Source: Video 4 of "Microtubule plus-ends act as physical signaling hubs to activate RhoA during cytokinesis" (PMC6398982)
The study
The authors film dividing Drosophila melanogaster S2 cells live to ask how microtubules tell the cell cortex where to contract during cytokinesis, following fluorescently tagged cytokinesis regulators over time.

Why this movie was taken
It is part of the basic description of where one regulator, Polo kinase, is found during division. The cell expresses Polo kinase tagged with EGFP (single channel, greyscale, brighter means more Polo-EGFP); no inhibitor or RNAi treatment is stated. Cells are flattened on concanavalin A-coated glass and imaged by TIRF, which shows mainly the part of the cell close to the coverslip. There is one panel. Frames are 15 s apart; the printed clock (min:s) runs from 00:00 to 36:53. Whether 00:00 is exactly anaphase onset is not stated for the movie. Scale bar 5 µm.

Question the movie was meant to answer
Where is Polo kinase as the cell divides, how does this change over time, and what happens to the cell's outline meanwhile?

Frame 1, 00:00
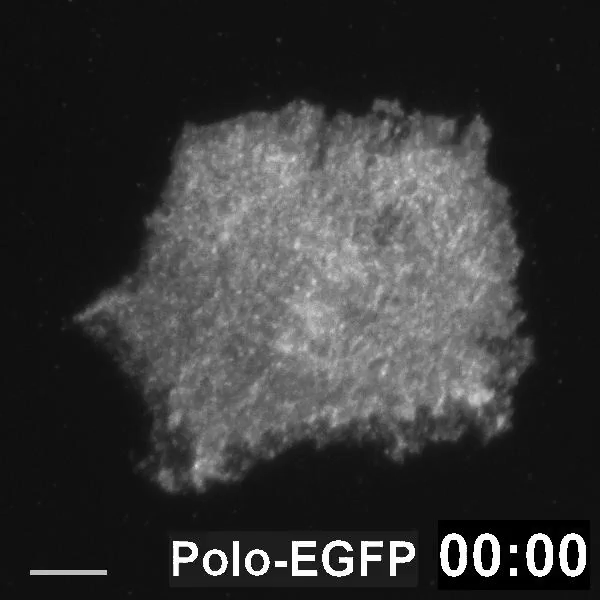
This is a Drosophila S2 cell that must convert the position of its spindle into a contractile ring at its equator. In animal cells generally, anaphase microtubules and the centralspindlin complex deliver the RhoGEF Ect2 (Pebble in flies) to the equatorial membrane. There it activates Rho, which drives actin assembly and myosin II contraction. Polo kinase is an upstream licence: from other work, it sits on centrosomes and kinetochores until metaphase, then moves to the central spindle, where it promotes the interaction between centralspindlin and Ect2. The open question is whether Polo also reaches the cortex on microtubules, and TIRF suits it because it mainly reports Polo close to the adherent membrane.

At this moment the cell has not polarised Polo toward any division plane. Polo-EGFP is spread as fine mottling over the whole adherent footprint, with no equatorial band and no convincing tracks or microtubule-tip spots. This is probably a mixture of cytoplasmic and membrane-proximal kinase. The slightly brighter central haze may be Polo on the spindle above, or simply closer contact with the glass. The cell remains broadly spread, with ragged, adherent margins and no paired indentations, so furrowing has not begun. Chromosomes are unlabelled, so metaphase and early anaphase cannot be separated here.

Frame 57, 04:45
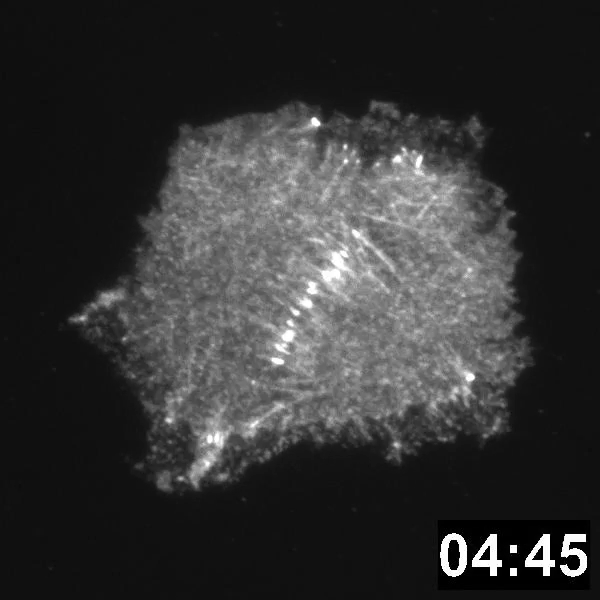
The cell has now built a central spindle and loaded Polo onto it, placing the kinase at the future division plane. Short Polo-EGFP streaks lie along the spindle axis by 01:30, form a row by 01:45–02:00, then thicken into brighter blocks. This probably reflects antiparallel microtubule overlaps bundling as Cdk1 activity falls; in S2 cells, the overlap protein PRC1 (Feo in flies) and its kinesin partner Klp3A recruit Polo there, whereas the centralspindlin kinesin Pavarotti is not needed (PMC1894651). Polo reached the midzone about 2.5 min after anaphase onset in that work, so this clock probably starts near anaphase onset.

Polo also reaches the periphery: bright spots appear there from 00:45–01:00, some capping fibre-like lines, probably microtubules with Polo near their plus ends. By 04:45 clusters lie near both margins in line with the midzone row, but isolated spots elsewhere show that this targeting is not yet strictly equatorial.

Ingression has already begun on one side. From about 02:30 the Polo-rich cell body draws back from one equatorial margin, by about 1 µm so far, leaving a thin, dim rim attached to the glass, and bright fibre ends sit on the receding edge. The opposite margin has not moved.

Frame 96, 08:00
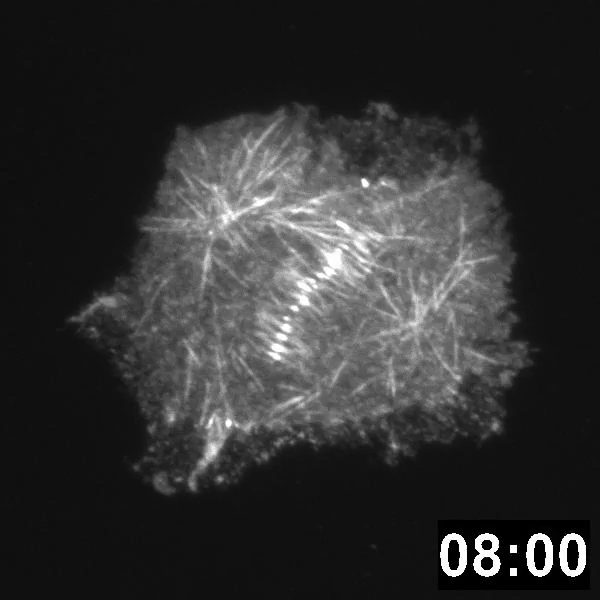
The cell keeps Polo at the central spindle while spreading it along astral microtubules. Fibres emerge from the mottled background from about 05:15–06:15, and one aster is clear by 06:45 to 07:15. By 08:00 a second is resolved on the other side of the midzone, marking the two poles. In fly cells, the phosphatase PP2A-Tws restores Map205's hold on Polo at mitotic exit and so returns Polo to microtubules (PMC11682627), which could explain lattice binding at this stage. Alternatively, the asters may have settled closer to the glass, into TIRF range.

Tip-like Polo is now more equatorial: most bright spots at polar margins fade, while those near both ends of the midzone persist. Polar fibres thus carry Polo without bright ends, so microtubule contact alone probably does not set the signalling site. At 06:45–07:15 some fibres ending in the equatorial spots fan out from a point away from both asters, so they may belong to a small separate array.

The equatorial body edge first seen to recede has now moved 2–3.5 µm toward the midzone, carrying bright fibre ends with it, and the opposite edge begins to follow from about 06:15. The outer edges beyond the poles stay put, so this is equatorial ingression behind a thin, attached rim.

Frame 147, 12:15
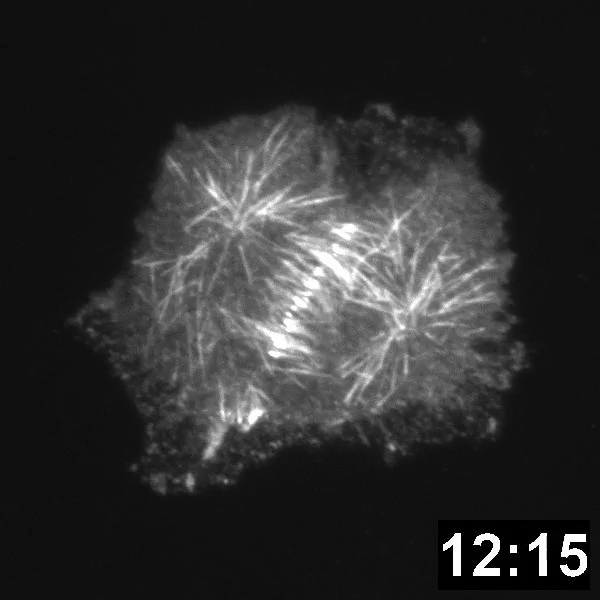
The cell is drawing in its body at the equator while concentrating Polo in equatorial microtubule bundles. Bundles flanking the central spindle brighten, especially at one end of the midzone, where a broad stack of Polo-rich fibres joins the row by 10:45. Astral microtubules from the two poles are probably overlapping there and being crosslinked, creating new Polo-binding sites.

Beside that stack, the body edge keeps advancing until about 10:00, at roughly 0.3–0.6 µm per minute since 02:30, and cuts a notch between the two asters. Its bright fibre ends travel with it and fade by about 09:15. At the opposite margin, Polo builds up at fibre ends into a bright cluster by 10:45–11:30, right on a body edge that has also receded. Both fit local tip recruitment where the cortex contracts, but Polo alone cannot show that it causes the contraction. Meanwhile both asters grow denser without comparable bright ends at polar margins. At 11:15 one aster's centre carries two compact Polo spots, probably its centrosome.

The equatorial width of the cell body has fallen from about 24–28 µm to about 18–23 µm. The outer adherent rim barely moves, probably because concanavalin A holds thin membrane on the glass while the thicker body contracts.

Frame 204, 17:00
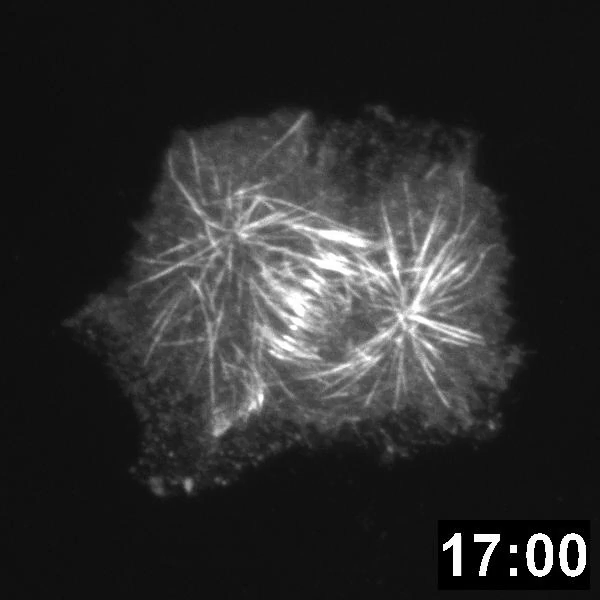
The cell is consolidating its signalling apparatus while ingression slows. Polo stays on the midzone, but the compact blocks become longer, overlapping streaks by 17:00, and the bundles at the end with the broad stack arch toward both poles. Antiparallel overlaps may be lengthening or recruiting more microtubules, or Polo may be spreading beyond them; in other S2 cells Polo also spreads from the midzone along the central spindle late in cytokinesis (PMC1894651). The poles stay about 13 µm apart, so spindle elongation has largely stalled.

Astral fibres rearrange from frame to frame while the midzone persists, consistent with dynamic astral microtubules around a more stable, crosslinked core. Both asters still carry Polo along their length without bright tips at polar margins.

At the equatorial margin opposite the stack, the Polo cluster shrinks from several bright fibre ends to a short, curved band on the body edge, and both move inward by up to about 2 µm. Polo may be passing to the cortex there, or microtubule ends may be gathering as the cortex draws in. The notch beside the stack hardly deepens, so the two margins are not ingressing at the same pace. The outer rim stays attached, probably by concanavalin A.

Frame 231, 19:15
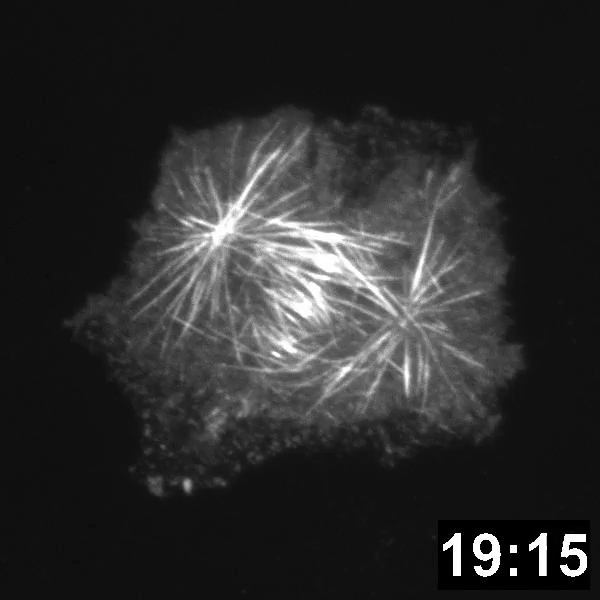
The cell loses its remaining equatorial Polo cluster while its midzone pool persists. At the margin opposite the broad stack, the compact band still meets fibres at 17:15, loosens into a dimmer patch by 17:45–18:00 and is only a faint haze by 19:15. The long astral fibres that led to it disappear over the same period, so Polo there probably depended on continuing microtubule contact. The lingering haze could be a brief cortical pool, but this weakens the idea of lasting transfer to the cortex. The microtubule ends could also have lifted out of TIRF range.

Astral microtubules are meanwhile reorganising: the aster that supplied many of those fibres becomes denser, with a bright Polo-rich centre and a thick bundle by 19:15. At 17:30–17:45 two round Polo spots, about 1 µm apart, show beside the other aster's centre, probably its centrosome. Midzone streaks shift but hold the same plane, as expected of crosslinked overlaps.

The body edge that carried the cluster advances about another 1 µm as the cluster fades. Both edges now lie close to the ends of the midzone, and the equatorial body is about 16–20 µm wide, roughly a third narrower than at the start, behind a rim that has hardly moved. Polo alone does not report the Rho activity behind this.

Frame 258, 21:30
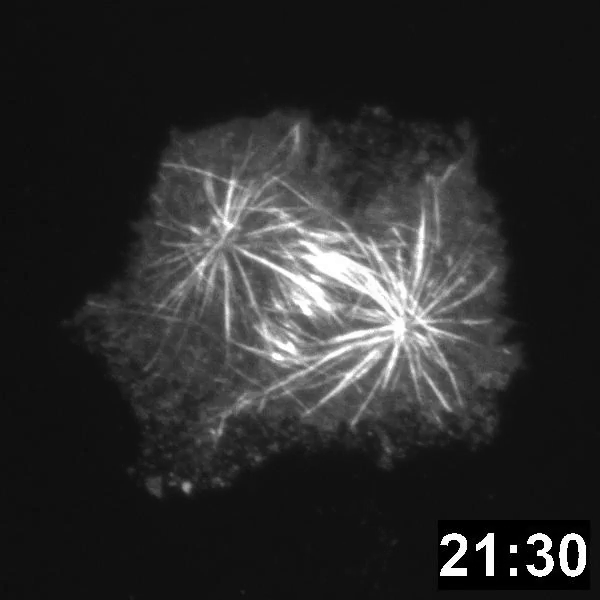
One aster now becomes denser in Polo-rich microtubules than its partner, while the midzone keeps its plane. The aster that was sparse at 19:15 fills with fibres from about 20:00 and has a bright centre by 21:30, while the other thins and dims. This could be microtubule growth and turnover with more Polo binding, or a pole settling into TIRF range as the other lifts. Spacing between the poles hardly changes, so the spindle is not lengthening.

Midzone Polo gathers into more distinct bundles with clearer gaps. The broad stack thickens and joins the newly dense aster, probably through further crosslinking of overlaps.

Long fibres from that aster again reach the margin that lost its cluster, but only faint streaks of Polo appear there. Microtubule contact may therefore be needed for the bright cluster but is not enough to rebuild it now, perhaps because tip recruitment has waned. The narrowed equator advances only about another 0.5 µm over this interval, so ingression has slowed to a crawl just as bright equatorial tips are missing. The two may be linked, but in one cell this is only a coincidence in time.

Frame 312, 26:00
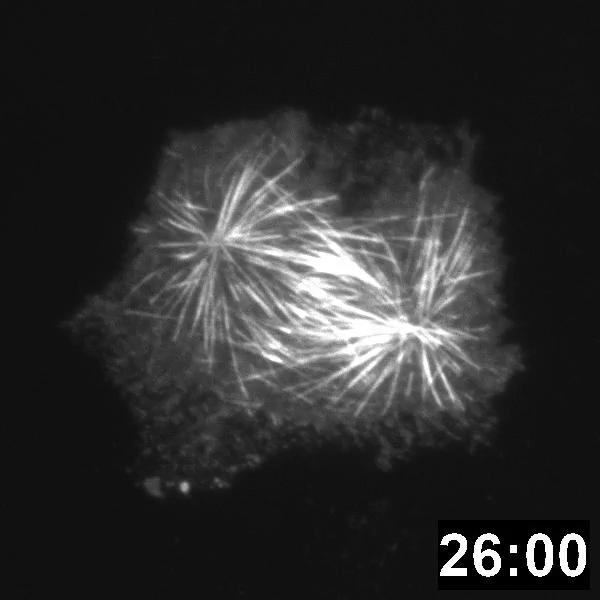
The cell has two dense asters again and is filling the gap between its midzone and one pole with Polo-rich microtubules. The aster that had thinned by 21:30 is dense by 23:00 while its partner stays well populated, so astral density fluctuates over a minute or two rather than passing from one half to the other.

Midzone Polo is still in separate blocks at 23:45. From 24:30, fibres fill the gaps, and by 26:00 a thick bundle joins the midzone to the denser pole and rivals the overlaps in brightness. Growing microtubules are probably being bundled there, giving Polo more lattice to bind, though fibres settling into TIRF range could look similar. Polo spread along the whole central spindle is also known from late cytokinesis in other S2 cells (PMC1894651).

The long fibres toward the margin that lost its cluster are gone by 23:00, and no bright tip cluster returns at either equatorial margin. Abundant microtubule Polo therefore does not restore equatorial tip enrichment. Pole spacing and the outer rim barely change. The cell body stays indented between the asters and narrows only slightly, so the furrow is held but not closing.

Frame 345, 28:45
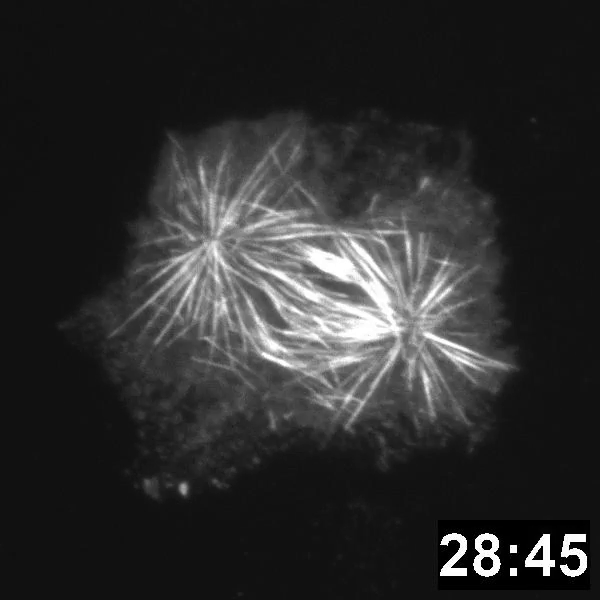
The cell is sorting its crowded interpolar microtubules into fewer, more separate Polo-rich bundles. The meshwork filling the midzone at 26:00 stays dense until about 27:15. Dark gaps then widen, leaving one compact, very bright block and several curved bundles by 28:45. Crosslinkers are probably zippering neighbouring fibres while unbundled ones depolymerise, although organelles pushing between fibres could also open gaps. From 27:15, a thick bundle also runs alongside the block to the denser pole, and the brightest midzone Polo now extends about 3 µm toward that pole, so Polo still coats microtubules well beyond the presumed overlaps.

Both asters stay dense while individual fibres turn over. One polar bundle reaches the margin by 27:45 and remains there at 28:45 without a bright Polo cap, which strengthens the case that cortical contact alone does not create tip enrichment. The denser pole's bright centre dims, perhaps because fibres there lift slightly out of TIRF range. Pole spacing and the adherent rim hardly change. The indented equator narrows by less than 1 µm, so ingression has almost stopped with the interpolar bundles still spread across the gap.

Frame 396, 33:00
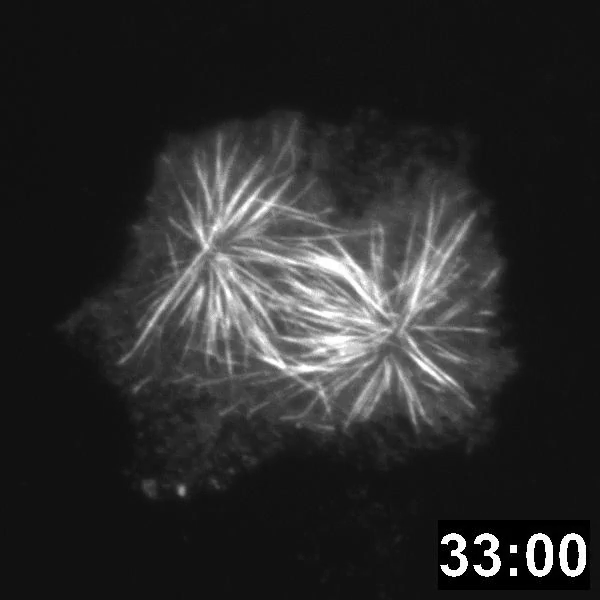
The cell keeps remodelling its Polo-coated spindle while its half-formed furrow stands still. The compact midzone block stays bright until 31:30, then loosens by 32:15 into a longer, dimmer curved bundle. Streaked fibres refill the gaps by 33:00. The sorting into fewer bundles was therefore temporary, and crosslinking probably continues alongside microtubule growth and loss. With ingression stalled, nothing squeezes the bundles together, so the midzone remains broad rather than compacting into a midbody.

The denser pole brightens again at its centre from 30:00 to 31:30, then dims by 33:00, while the other pole brightens briefly at 32:15. Such reversals fit astral turnover or poles rocking in and out of TIRF range better than any directed transfer of Polo.

Fibres cross or curve along the equatorial cell-body edge opposite the former broad stack, but no bright tip cluster returns there. At 29:30 one polar bundle does end briefly in a bright spot at the margin, so tips can still gather Polo, or several fibre ends coincide, without a lasting cluster. Pole spacing, the adherent rim and the indented body edge barely change, and the body does not spread back over the rim, so the furrow has stalled but not regressed.

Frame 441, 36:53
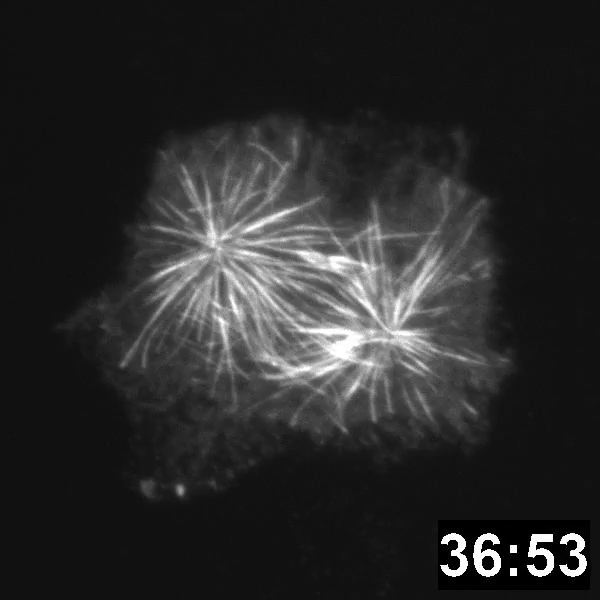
The cell ends the movie with Polo still on its microtubules and its furrow stalled partway. Its midzone pool resolves into separate patches: the loosened bundle compacts again by 33:30 and stays as a bright block, while a second mass merges with thick fibres at the nearer pole by 34:15–34:45. That connection narrows by 35:30, leaving a compact patch beside the pole at 36:53, clearly off the original midzone plane. Crosslinkers probably gather fibres into uneven bundles as others turn over, so bright Polo need not mark antiparallel overlaps alone.

Astral fibres keep changing, and one long fibre crosses the equatorial region around 34:15 without rebuilding a Polo cluster at the margin. Bright fibre ends flash up at one polar margin around 33:45–34:00 and again at 35:30, but fade within a few frames. The equatorial tip enrichment was therefore transient, whereas spindle Polo lasted.

The outer rim hardly moves, but the cell body remains indented between the asters, about 12–17 µm wide at the equator against 24–28 µm at the start. Most of that ingression came in the first 20 min. Strong adhesion, fading contractile signalling or the persistent microtubule bundles could have stopped it, and Polo alone cannot distinguish them.

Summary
Polo kinase helps a dividing cell turn spindle position into local Rho activation; in human cells, its relative Plk1 promotes Ect2 binding to centralspindlin (PMC2680334). Here Polo-EGFP starts diffuse (00:00), then lines up on the forming central spindle by 01:45–02:00, as anaphase microtubules probably bundle into antiparallel overlaps. Bright spots, probably Polo near microtubule plus ends, appear at the periphery from 00:45–01:00. They become mainly equatorial by 08:00, as polar spots fade while asters emerge with Polo along their length. The cell body draws in at the equator, first at one margin (02:30 to about 10:00) and then more slowly at the other (from about 06:15 to 19:15), with bright fibre ends riding on the receding edges. One cluster fades by about 09:15; the opposite one peaks around 10:45–12:15, shrinks by 17:00 and is a faint haze by 19:15. By then the equatorial body is about a third narrower. Ingression then nearly stops, behind a thin rim that stays attached, while astral and midzone Polo persist to 36:53 and bundles repeatedly form, loosen and regroup.

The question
The movie answers most of this. It clearly shows Polo moving from a diffuse pool (00:00) to midzone bundles, astral fibres and equatorial fibre ends (12:15). The equatorial end clusters are then lost (19:15), while spindle and astral Polo last (28:45, 36:53). The outline changes on two levels. The outer adherent footprint shrinks by only about 2%, but the Polo-rich cell body narrows across the equator from about 24–28 µm to 16–20 µm by 19:15 and 12–17 µm at the end, while the outer edges beyond the poles move about 1 µm or less. This is a furrow that starts on one side and stalls; division is not completed. Transfer of Polo to the cortex is not settled, because no membrane or microtubule marker separates tip-bound from cortical kinase. TIRF also misses structures that lift from the glass, and a body edge lifting off would look like ingression. One cell cannot show that Polo's position causes contraction, although in another cell of this study, filmed with myosin II, myosin gathers along margins that carry Polo-bright tips.

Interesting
1. Tip clusters are lost while lattice binding persists, and later fibres mostly reach margins without bright caps, apart from brief ones at a polar margin (29:30, 33:45–34:00, 35:30). Polo may have two binding modes, with strong tip binding limited to an early window. In other work, midzone Polo needs Feo and Klp3A, and furrows still form without Feo (PMC1894651), so the midzone pool may not be the one that starts the furrow. In this study's Polo-inhibitor movie, tip spots outlast drug addition, so kinase activity may not be needed to hold Polo there. Imaging Polo with EB1 and Pavarotti would test which partner is lost.

2. The two equatorial margins ingress one after the other and lose their clusters about ten minutes apart, and a broad midzone stack forms beside the earlier loss. Bundling into overlaps may remove free plus ends from that cortex once the edge comes close. I have low to moderate confidence: this is one cell, and fibres can leave TIRF range. Feo depletion and imaging at several depths would help.

3. Ingression nearly stops once equatorial tip Polo has gone, and late Polo-rich bundles regroup near one pole. Loss of tip signalling could end contraction, or adhesion and the uncompacted bundles could block it. The timing is visible, but the cause is a guess. Labelling myosin II and active Rho on weaker adhesive substrates could separate these.

